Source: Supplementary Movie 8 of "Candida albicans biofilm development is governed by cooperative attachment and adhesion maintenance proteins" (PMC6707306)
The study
The authors pump medium over the coverslip surface of a flow chamber, at a shear force like that of saliva (0.8 dynes/cm2), and film one location for about 18 h. They compare wild-type C. albicans with deletion mutants to ask which proteins and regulators matter for biofilm development.

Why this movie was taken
It shows the Δbcr1 mutant, which lacks Bcr1, a transcription factor that regulates several adhesin genes. Imaging is dark field with no fluorescent marker: cells appear bright on black, and summed brightness is used as a measure of biomass. Single panel; flow is from right to left. For the first 2 h the medium carries cells (1×10^6 per ml) and recirculates; after 2 h it is cell-free. Images are every 2 min up to 2 h, then every 15 min, so the time step changes at 2 h. The clock in hours is printed at upper left. The slide is at 23 °C. Scale bar 50 µm.

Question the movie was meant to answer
How does the population of Δbcr1 cells on the surface change over time under flow, in number, position, shape and amount?

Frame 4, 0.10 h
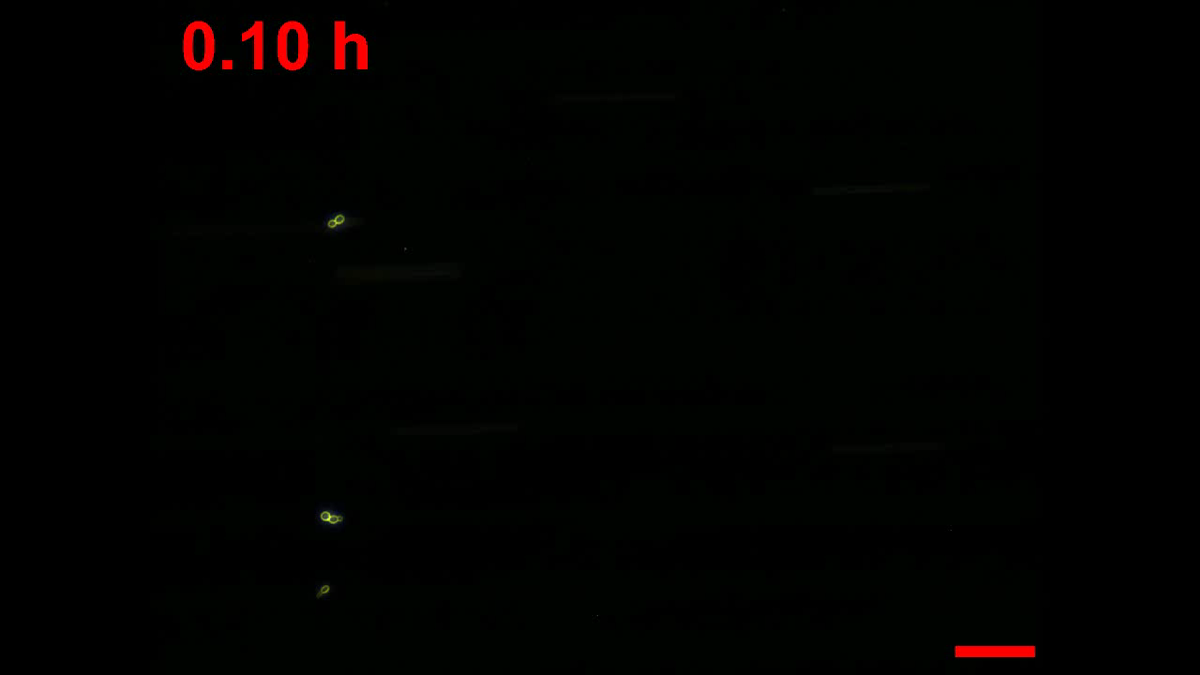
Candida albicans builds a biofilm in steps. Yeast cells stick to a surface through wall adhesins, bud or send out hyphae, and hold to one another as the layer thickens. Bcr1 is a transcription factor that, in other work, switches on wall adhesin genes such as ALS1, ALS3 and HWP1, yet is not required for making hyphae itself [PMC3026825]. The Δbcr1 mutant therefore asks whether cells that may still grow and change shape can stay anchored while saliva-like shear pulls on them. Biomass on the glass is a balance: arrival from the medium (only for the first 2 h) plus growth, minus detachment.

At 0.10 h colonization has barely begun. Only three small groups sit on the surface: a joined pair that is probably a mother and its bud, a cluster of two or three cells, and what looks like a single cell. All are round to oval yeast about 5–7 µm long, outlined because their walls scatter light. The single cell bears a narrow projection nearly 5 µm long, an elongated bud or short germ tube that probably began in suspension; none of the others shows a filament. Other cells are being carried past, smeared by the exposure into faint streaks along the flow, so the supply far exceeds what has stuck. The sharp outlines show that the three groups are holding during the exposure, but one frame cannot tell how firmly or for how long.

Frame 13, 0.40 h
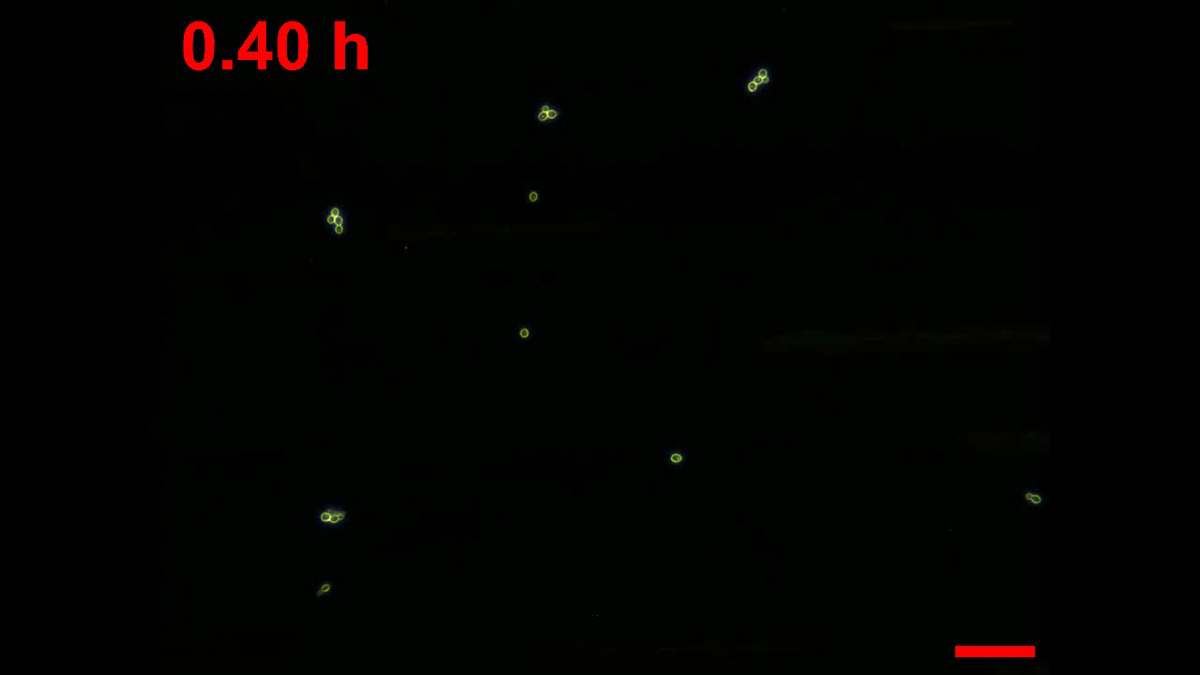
Arrival from the medium, not division, is building the Δbcr1 population. In 18 minutes the attached groups rise from three to nine, about six cells to about twenty, while budding yeast at 23 °C would need well over an hour to double. Cells land singly and as ready-made clumps, the first between 0.20 and 0.27 h. The original pair, on the downstream side, becomes a group of four between 0.33 and 0.40 h, far too fast for budding, so it probably caught a passing pair. Similarly, a clump of about four appears where a lone cell sat at 0.33 h.

Some cell–cell cohesion and glass adhesion therefore survive without Bcr1, perhaps through adhesins it does not control or nonspecific contact. Attachment is not always lasting: one cell or pair present at 0.33 h is gone by 0.40 h, probably pulled off by shear, whereas the original three sites still hold cells. All cells remain yeast, with no clear hyphae yet.

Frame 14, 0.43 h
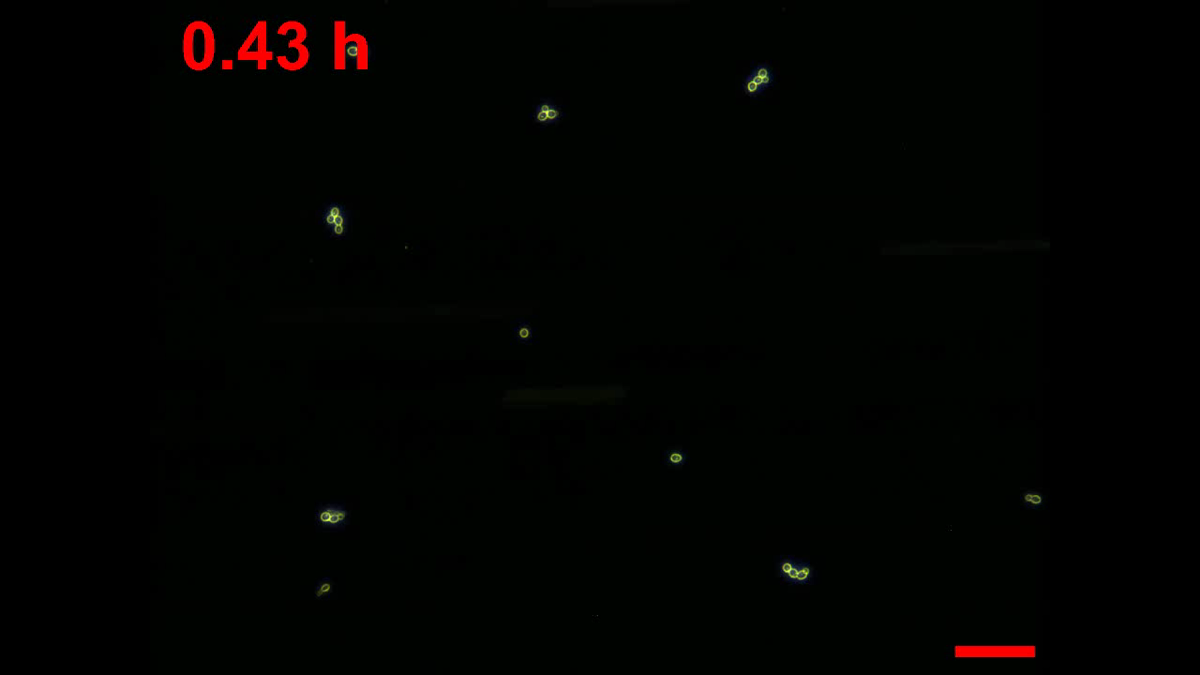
The Δbcr1 population keeps turning over: within two minutes the surface gains two groups and loses one, rising to ten groups and about 24 cells. A curved chain of three full-sized yeast plus a smaller, probably budding cell lands on bare glass. It must have been carried in, since no bud could grow into it that fast, and it is probably a family whose daughters have not separated or a clump formed in suspension.

A lone yeast in the upper middle has let go. The new single cell near the clock is probably a separate arrival, because it lies about 90 µm to the side of the lost cell's downstream path. Single cells may be held by fewer contacts than clumps, but one loss cannot establish that, and two other singles stay put. The remaining groups hold position and shape, all still yeast.

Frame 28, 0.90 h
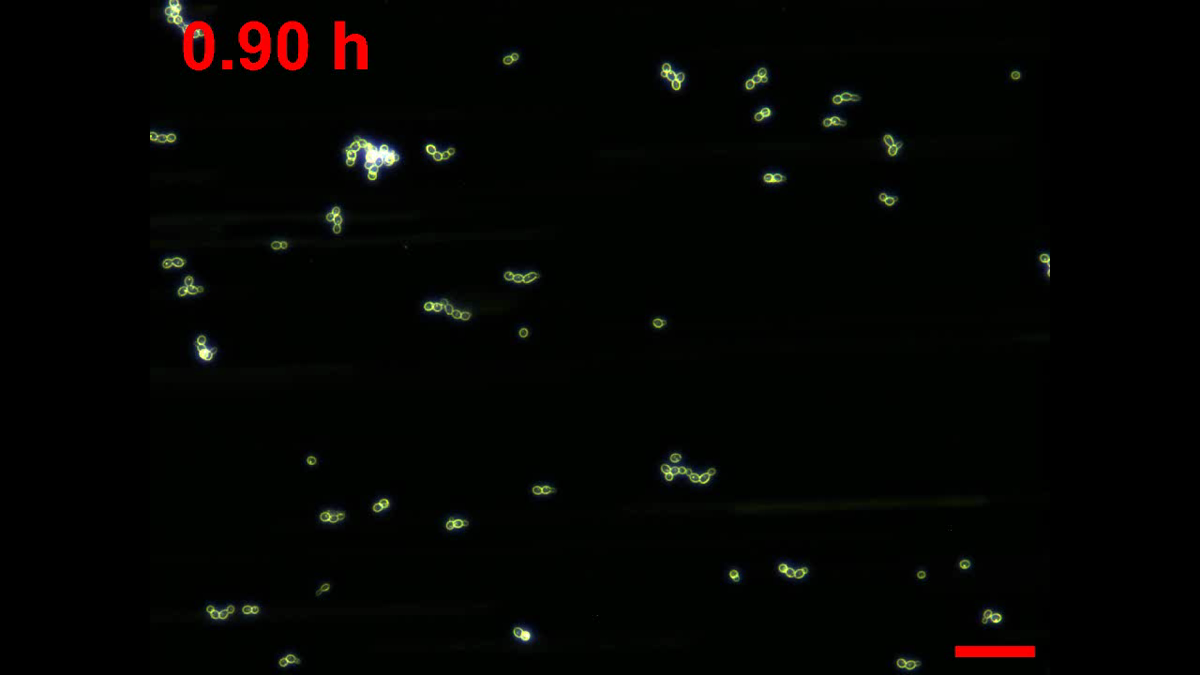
Arrival continues to outpace loss, so the Δbcr1 surface population climbs steeply, from ten groups (about 24 cells) to about 40 groups and roughly 130 cells in 28 minutes. Division could not supply a fivefold rise that fast, and most newcomers land as ready-made pairs, chains or clumps.

Attached cells also act as capture sites. Near the clock, a small founder gains a curved chain by 0.67 h, then more cells until a dense heap forms by 0.90 h. Its overlapping cells scatter so strongly that brightness may no longer track cell number there. Cell–cell cohesion thus works without Bcr1, through unknown molecules.

Anchorage remains selective. A five- or six-cell clump present at 0.50 h is gone by 0.60 h, and a three-cell group held since before 0.43 h is gone by 0.73 h, while a lone central cell persists. This weakens my suggestion that clumps hold better than singles: a larger clump also catches more drag. Cells remain yeast, without clear hyphae.

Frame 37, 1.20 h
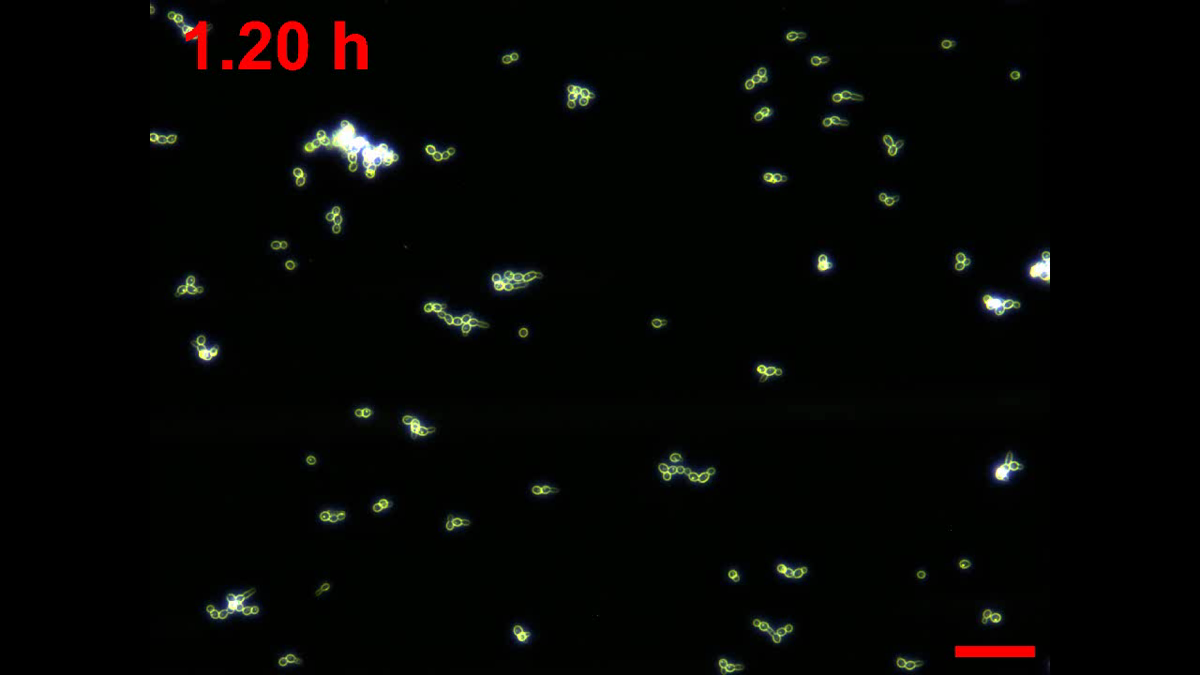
The Δbcr1 layer now gains biomass as much by piling onto attached cells as by colonizing bare glass. Groups rise from about 40 to a little over 50, but the largest gains come at existing sites. A clump bridges two neighbouring groups at the lower downstream side by 0.93 h, and the big heap near the clock expands downstream in two steps between 1.07 and 1.13 h. These jumps within minutes mean capture, not division, with attached cells probably intercepting or slowing passing clumps.

Loss continues. A lone yeast stays only briefly around 0.93 h, and a pair leaves after 1.13 h. A cluster of about four leaves between 1.00 and 1.07 h, while a larger one appears some 60 µm downstream; it may have been relodged with added cells, or be a new arrival.

Some cells also bear narrow, tapering projections. One in the upper upstream region lengthens by about 3 µm, consistent with early hyphal growth or an elongated bud. Others landed already elongated, so shape change may have begun in suspension.

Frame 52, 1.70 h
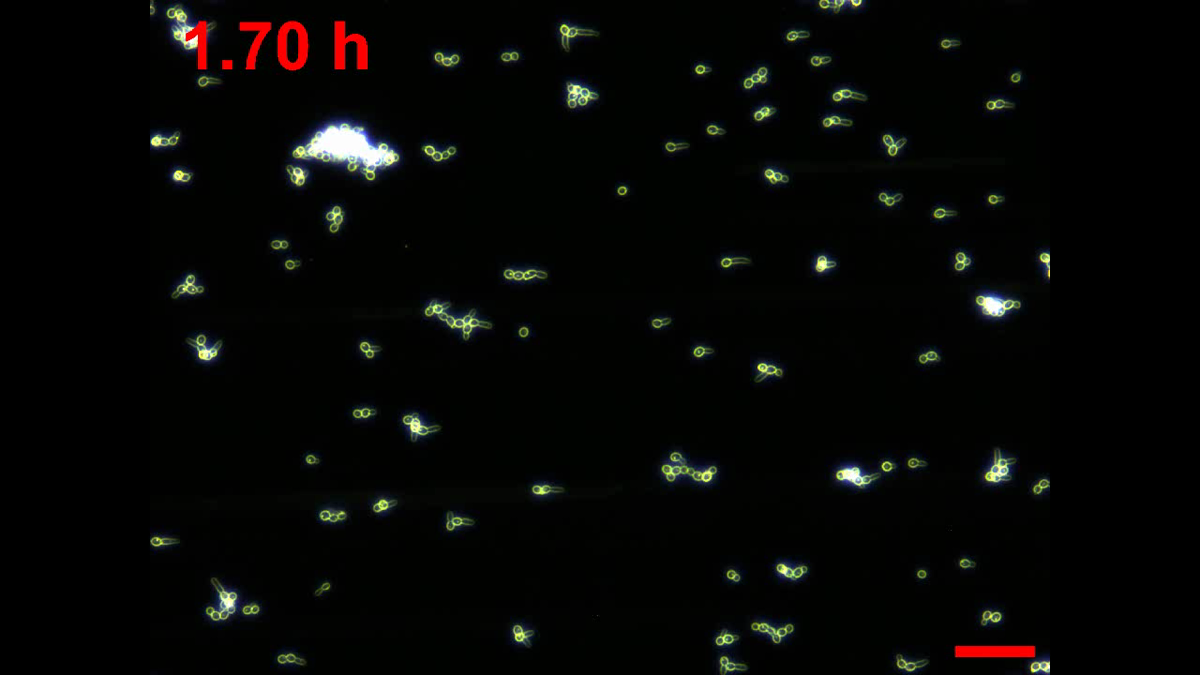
The Δbcr1 cells still accumulate, from a little over 50 groups to roughly 75, but captured cells now detach in bulk. A central chain of three yeast and a bud, settled since about 0.90 h, had caught several cells by 1.20 h and gathers a heap by 1.57 h. By 1.60 h everything captured has gone, while the founding chain still sits in place with its bud enlarged. A three-cell group upstream repeats this: it gains a clump by 1.40 h, loses it by 1.67 h and keeps its founders. A heap at the upstream edge also sheds most of its cells between 1.30 and 1.40 h. First settlers thus outlast what they catch, so the bonds between founders and newcomers evidently fail before the founders' hold on the glass, probably because each capture adds drag without new anchorage. The heap near the clock nevertheless holds and fills in.

Hyphal growth is now convincing: attached cells lengthen narrow, parallel-sided tubes, and a previously round yeast downstream starts one. Bcr1 is thus not required to begin hyphae. Many tubes point upstream, including on new arrivals; perhaps the tube sticks first and flow swings the mother cell downstream, though that pivot is not seen.

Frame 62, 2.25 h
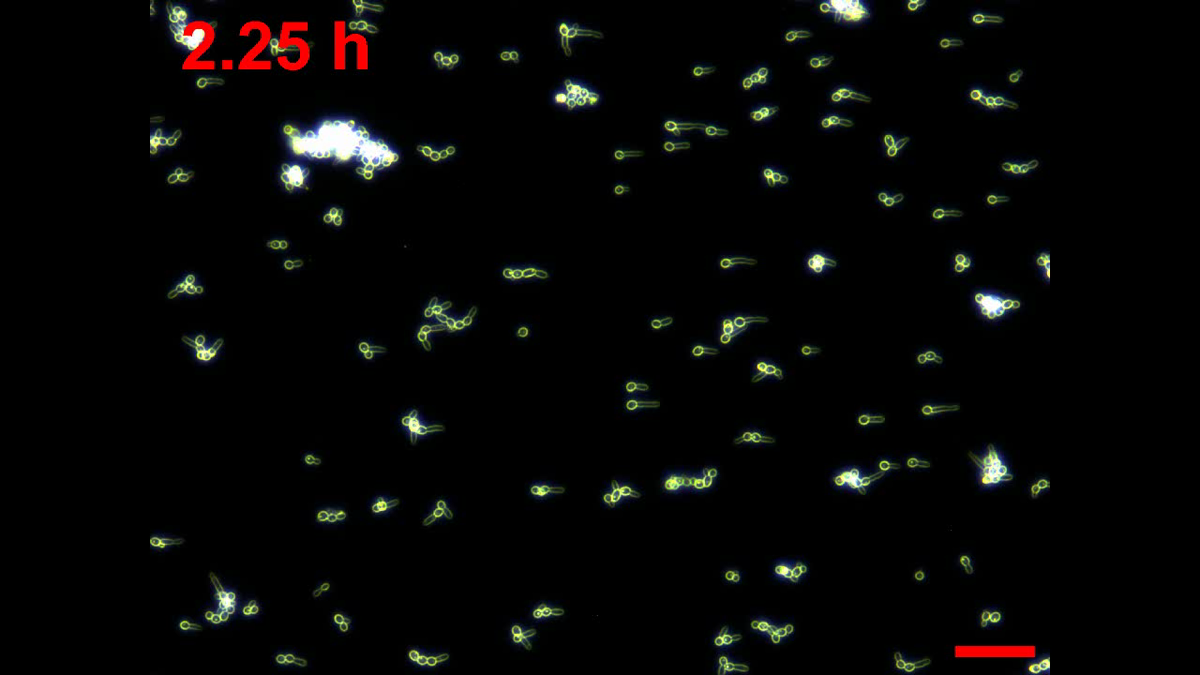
The arrival phase is ending, and Δbcr1 cells reach its close still gaining but loosely held. Groups rise from about 75 to the low 90s, mostly by landings before 1.97 h. The heap near the clock gains cells on its downstream edge by 1.77 h, and its small neighbour grows. A few new groups appear after 1.97 h, from the last seeded medium or as cells relodged from upstream.

Between 1.97 and 2.25 h, loss and shifting stand out: a pair left of centre goes, and a branched central chain folds, so part of its upstream end now lies downstream. A small group with a tube also slips downstream and turns. Some contacts evidently act as hinges, supporting the pivot idea for anchored groups, though the motion itself falls between frames. The heap's upstream shoulder now resolves into separate cells, so it has probably spread or thinned.

Several tubes lengthen by a few micrometres. With fresh cells cut off, further gain must come mainly from growth, plus relodged cells.

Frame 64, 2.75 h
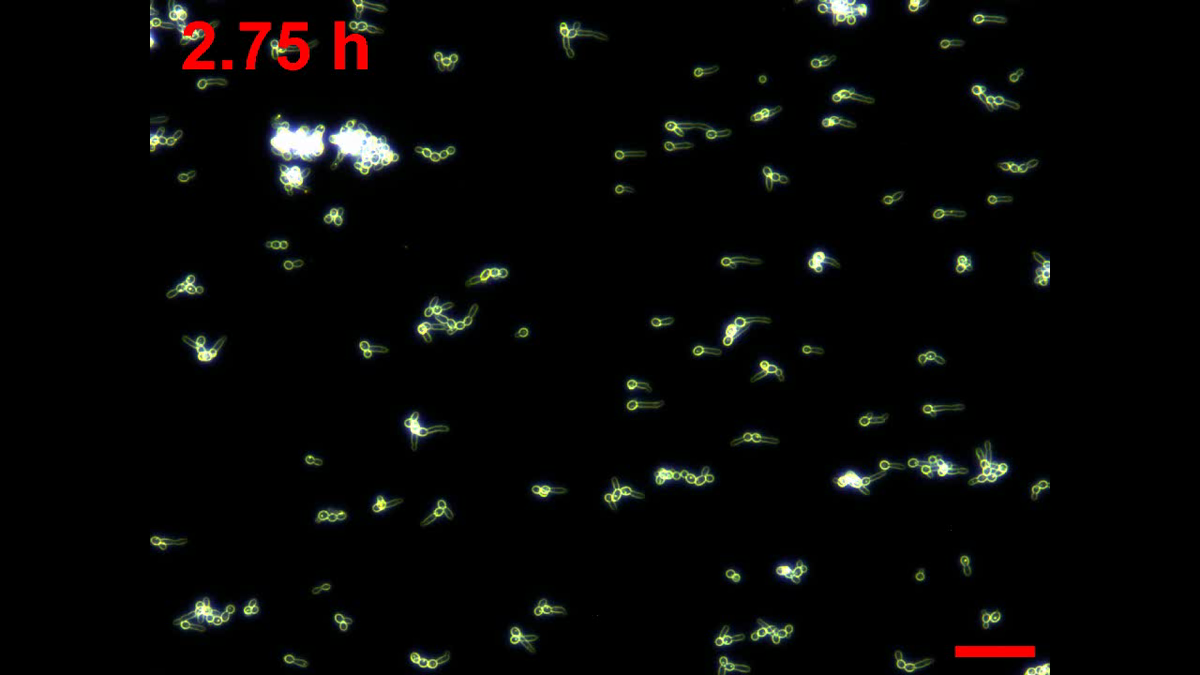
With the supply of cells cut off, shear starts to thin the Δbcr1 population in number, but not yet in amount. Five groups disappear, including two clumps that leave whole by 2.50 h, and several others lose cells. Groups that stay put meanwhile gain about 12% in covered area in the half hour as tubes lengthen, so total cover still edges up by a few per cent and summed brightness holds. Detachment is selective, since many lone cells with tubes hold position while multicellular clumps go, perhaps because clumps stand taller in the flow on few anchors.

The big heap stretches downstream by 2.50 h and is torn in two by 2.75 h, its downstream half displaced about 10 µm, so cohesion failed in its middle. A compact upstream cluster shrinks as a new clump appears on its downstream neighbour, probably shed cells relodging: redistribution rather than gain.

A central chain, the founders that outlasted their captured heap, reverses about its former downstream cell, which stays put while its other end swings downstream. This strengthens the hinge idea: one contact evidently holds there. Lone tubed cells lengthen by 3 to 4 µm, so growth still covers the losses.

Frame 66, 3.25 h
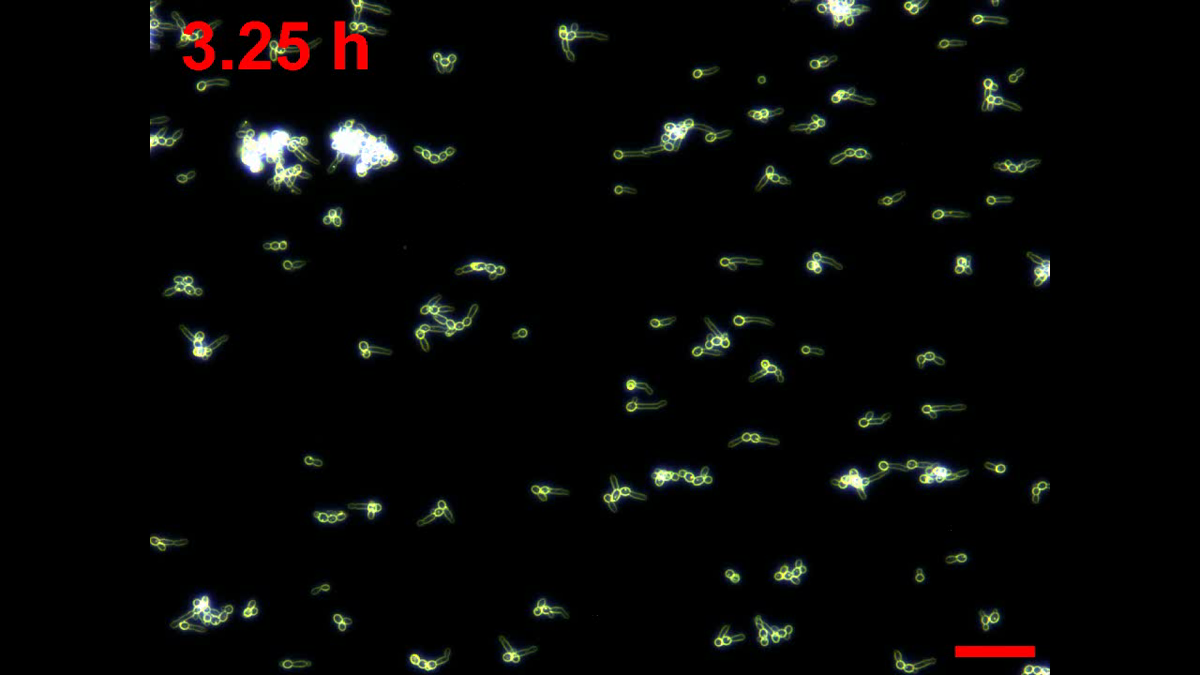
Shear is redistributing the Δbcr1 cells as well as removing them, so sudden local gains mostly reflect relodged cells. The torn heap's downstream half holds until 3.00 h, then slips about 20 µm by 3.25 h, while its upstream half stays. The slipped half has loosened, exposing short hyphal tubes, so its cells also filament.

Elsewhere, a branched clump at the far upstream side shifts onto its downstream neighbour by 3.00 h, and the combined cluster has shrunk by 3.25 h. A central clump likewise leaves a tubed cell that stays put and lodges on the next cell downstream. A cluster gained in the upper centre by 3.00 h probably came from upstream. Two groups disappear outright, one bearing long tubes, so hyphae alone do not secure anchorage.

One lower downstream pair keeps its place as its tube swings from upstream to downstream: here the yeast end is the hinge, which weakens my tube-first attachment idea. Tubes lengthen only a few micrometres, yet groups that stay put gain about 9% in covered area. Total cover still rises by about 5% as groups become fewer, partly because loosened heaps spread; summed brightness peaks at 3.00 h.

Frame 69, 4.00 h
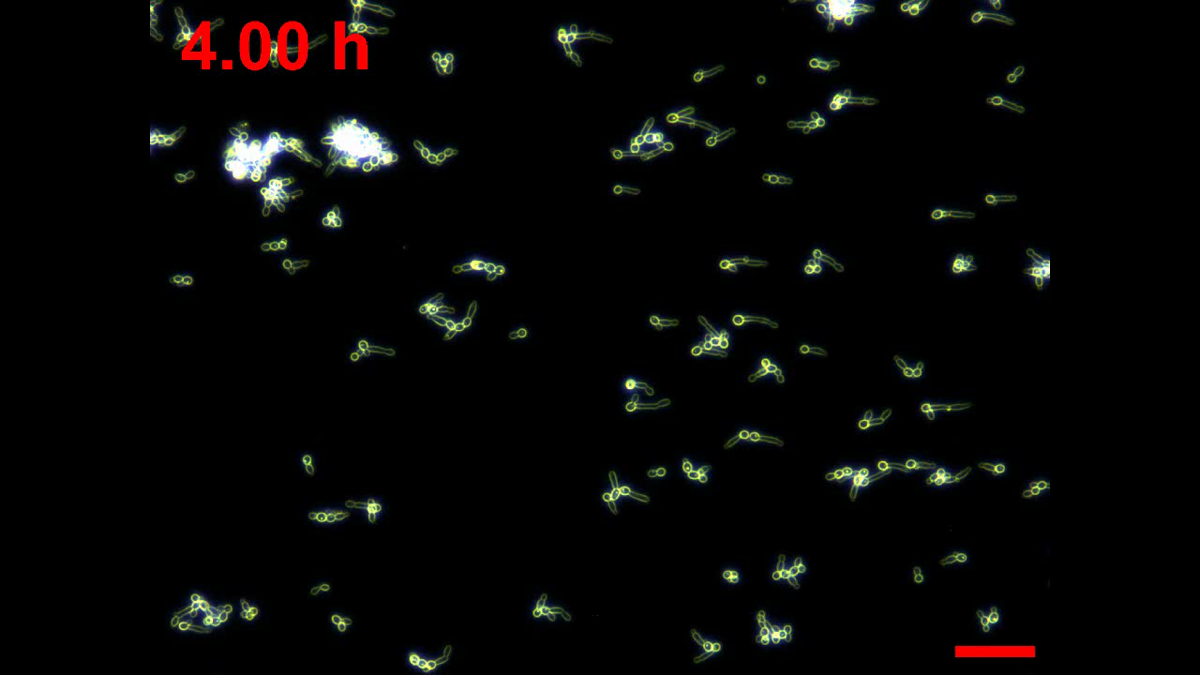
Loss from the Δbcr1 layer is speeding up: roughly 14 of about 85 groups vanish in 45 minutes, against a handful in each of the previous half-hours. Detachment comes in bursts, with seven groups gone by 3.50 h, including a V-shaped clump on the downstream side, and five more lost between 3.75 and 4.00 h, mostly upstream or centrally. Lone cells with long tubes now go too, including one near the clock after 3.75 h, which weakens my view that they outlast clumps; lengthening hyphae probably add drag without enough new anchorage.

Many clumps fail in part. A downstream cluster is stripped to a pair that then holds, so few of its cells were probably truly anchored. The upper-centre cluster thins by 3.50 h, leaving some cells beside a tubed cell downstream. The torn heap's downstream half creeps about 10 µm further, and its lower lobe pulls away by 4.00 h.

Growth now falls behind, but not by far. Groups that stay put gain about 15% in covered area through longer tubes and new buds, so total cover and brightness drop by only 4–8% while about one group in six is lost.

